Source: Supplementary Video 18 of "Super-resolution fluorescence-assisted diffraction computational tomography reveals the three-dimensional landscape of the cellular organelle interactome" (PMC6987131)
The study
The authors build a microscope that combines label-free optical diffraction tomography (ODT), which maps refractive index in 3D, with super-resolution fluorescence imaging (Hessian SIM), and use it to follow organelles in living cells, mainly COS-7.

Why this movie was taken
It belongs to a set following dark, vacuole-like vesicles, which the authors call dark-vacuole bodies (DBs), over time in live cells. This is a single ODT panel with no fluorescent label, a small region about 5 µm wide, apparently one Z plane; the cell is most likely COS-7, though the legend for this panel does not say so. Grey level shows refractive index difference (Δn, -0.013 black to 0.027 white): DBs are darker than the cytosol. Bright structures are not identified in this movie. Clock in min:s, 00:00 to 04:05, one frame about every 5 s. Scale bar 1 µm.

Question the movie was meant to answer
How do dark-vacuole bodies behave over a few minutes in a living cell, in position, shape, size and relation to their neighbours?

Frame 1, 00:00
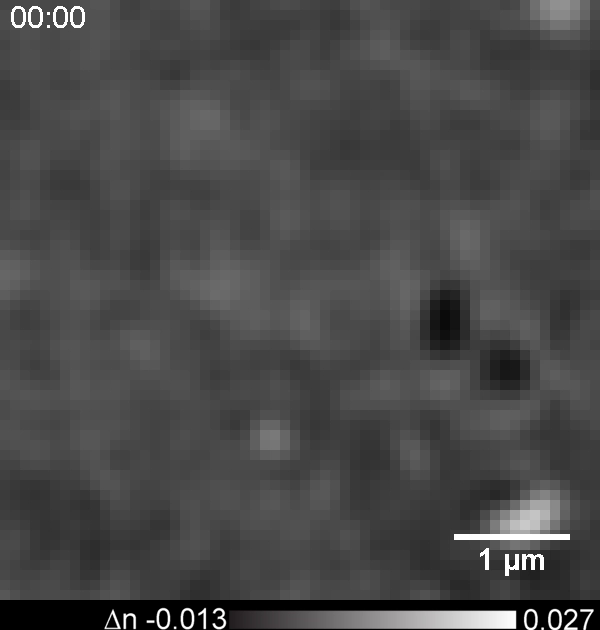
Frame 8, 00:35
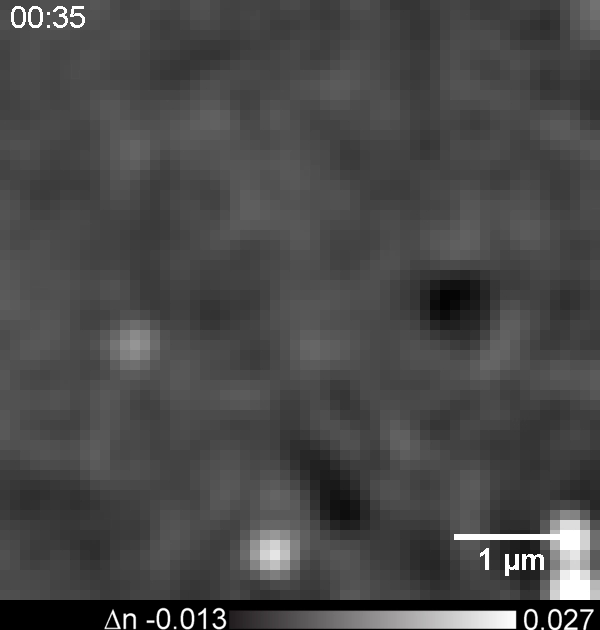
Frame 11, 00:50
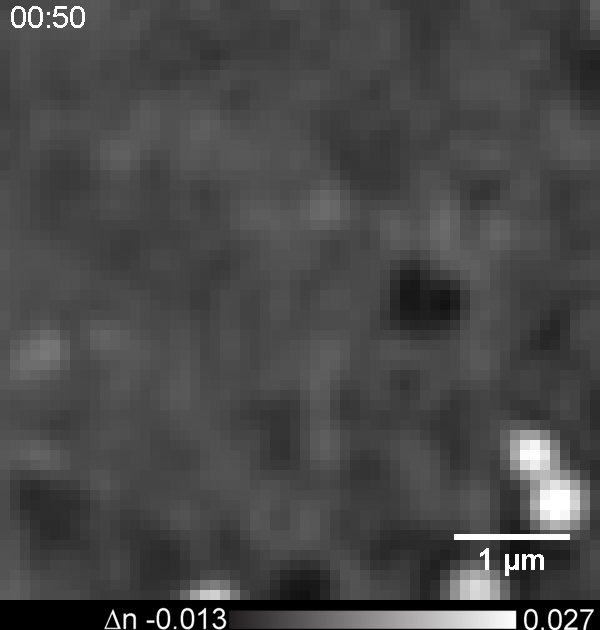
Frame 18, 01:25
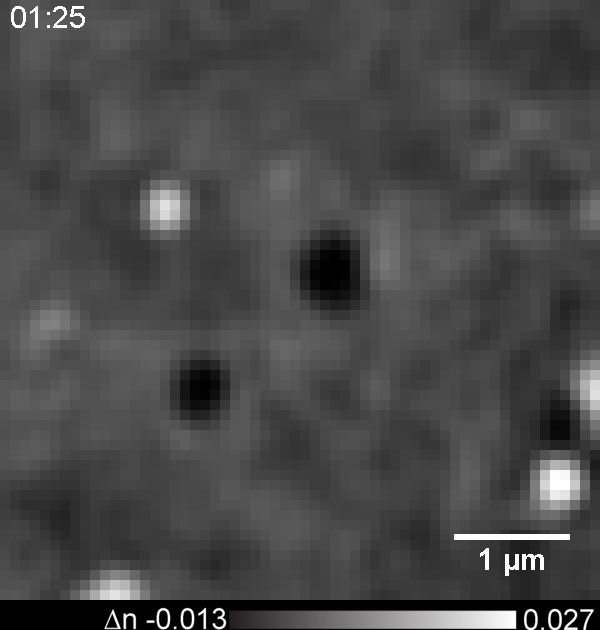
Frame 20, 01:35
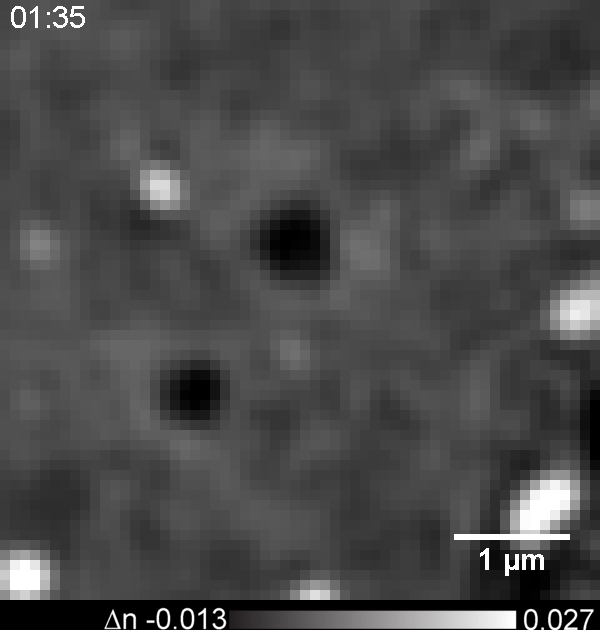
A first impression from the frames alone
Apparent cascade of like-with-like mergers: two pairs become two bodies, which become one. Seen: the first pair becomes one body by frame 3 and the second pair by frame 9. Those two products form one elongated profile at frame 31, and it stays single to the end. Three apparent mergers within 2.5 min in a field about 5 µm wide is a high local rate. Dense bodies in the same field meet several times and usually part. Established: compartments with matching tethers and SNAREs fuse with one another, and macropinosomes and endosomes are known to do so. Inference: dark-vacuole bodies may be one fusion-competent population that coarsens into fewer, larger vacuoles, and the third body (about 0.8 µm) could be an earlier product. The first two mergers are the weaker cases because a partner could have left the plane.

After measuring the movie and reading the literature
Dark vacuoles merge in sequence, as paper states
In one small field of a live cell, three pairs of watery vacuoles each became a single body, the last pair being the products of the first two, and the source paper already marks two of these three steps and calls them fusion.

What cannot be tested comes first: this movie has one plane, one frame every 5 s, no dye and no membrane marker. Fusion is therefore inferred from shape, not shown by mixing of contents.

What is seen is as the first reader described. In one field, 3 of 3 followed dark pairs become single bodies. Two small vacuoles touch at 00:05 and are one at 00:10. A fainter pair becomes a bar at 00:35 and one body at 00:40. These two products are followed in every frame until 02:25, when two black lumens are still divided by a brighter saddle. At 02:30 there is one filled ellipse of about 1.0 by 0.7 µm, soon a near-round body of about 0.8 µm, single to the end. The last event is hard to explain except by fusion, because the product is larger than either partner and never splits. The first two are weaker, being faint and near the resolution limit.

A size budget does not settle more. With optical blur and display clipping modelled, the product lies above volume addition and below membrane-area addition in all eight settings.

Some measurements go against a general rule. Two further dark-dark approaches flagged in this movie gave no visible merger, though they may be shadows. In Video 25, bodies of about 1.4 and 0.9 µm stay 153-285 nm apart for 110 s, similar to the gaps before two of the mergers here, without fusing. I then opened Video 26, the same pair 0.68 µm away. They are separate there too, at 293 nm or more, often with a bright thread between them. So this pair shows that closeness in one plane does not ensure fusion, but not that the vacuoles refuse to fuse. No merger was seen in any of five other movies, which offered few chances. A rate, like-with-like selectivity and any molecular cause remain untested.

The source paper already reports the result. It says that dark-vacuole bodies fuse with each other to grow, citing this movie, and Fig. 5c arrows the first and third events as sequential fusions. Its last three printed times, 00:15-00:25, do not match the movie clock for those images (02:25 and later). Fig. S14 shows only that such bodies exist in other cells. What is left is one unmarked merger.

It is also expected biology. Most of these bodies overlap EEA1 and FYVE markers, and fusion of late endosomes and of macropinosomes with their own kind is in print. The finding is likely real, already published, and of low further interest.

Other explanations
1. Overlap in depth: event 3 about 0.06, events 1 and 2 about 0.15 each. Against it, the event 3 product is single and round in 19 of 19 later frames. Not excluded by a Z stack.

2. One partner leaves the plane: event 3 about 0.02 (the product exceeds both partners); event 1 about 0.1; event 2 about 0.15. The joined shapes at frames 2 and 8 speak against it.

3. Motion blur within the 1.22 s acquisition: could explain the joined shapes at frames 2 and 8, not the lasting single bodies. About 0.05.

4. A pre-existing dumbbell rounding up: event 1 about 0.1. Unlikely for event 3, whose partners were over 1 µm apart before.

5. Chance fusion of any endosomes rather than like-with-like recognition: cannot tell. Dark-bright gaps under 260 nm occur in many frames without a visible merger, but optical gap is not contact and the bright bodies are unidentified.

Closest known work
PMC6987131 (source, opened): nearest; same movie, same conclusion, 2 of the 3 events marked. Left as new: only the unmarked second merger and the size and gap measurements.

PMC11498936 (opened, passages): late endosomes of mouse visceral endoderm fuse with one another and become one round vesicle in about 32 s (n=37). Same kind of event; differs in cell type, size and use of dyes.

PMC514490 (opened, passages): cites that macropinosomes in EGF-stimulated A431 cells fuse with one another but seldom with early endosomes. No label-free imaging.

PMC2726762 (opened, passages): cites Rab5 and EEA1 in early endosome fusion; macropinosome context.

PMC7194439 (not opened, search text only): frequent homotypic fusion of EEA1 early endosomes.

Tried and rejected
Membrane-area conservation with water uptake: raw diameters favoured it (814 nm by area, 728 by volume, about 787 measured), but the blur-and-clip model places the product between the two rules in 8 of 8 settings, so no claim.

Merger rate per encounter: rejected; 3 events, 1 sustained non-merging pair, no depth, and flagged gaps include likely shadows.

Close pairs in Video 27: 14 flags in 200 frames, nearly all brief and mostly shadows beside bright bodies in the frames viewed. One real second dark body appears at the left edge (frame 56, 293 nm, cut by the edge) and is not visible in the next viewed frames. Not usable either way.

Video 25 pair as a firm negative: weakened after Video 26 was opened.

Literature search found no other label-free report of low-index vacuole fusion, which is weak evidence of absence.

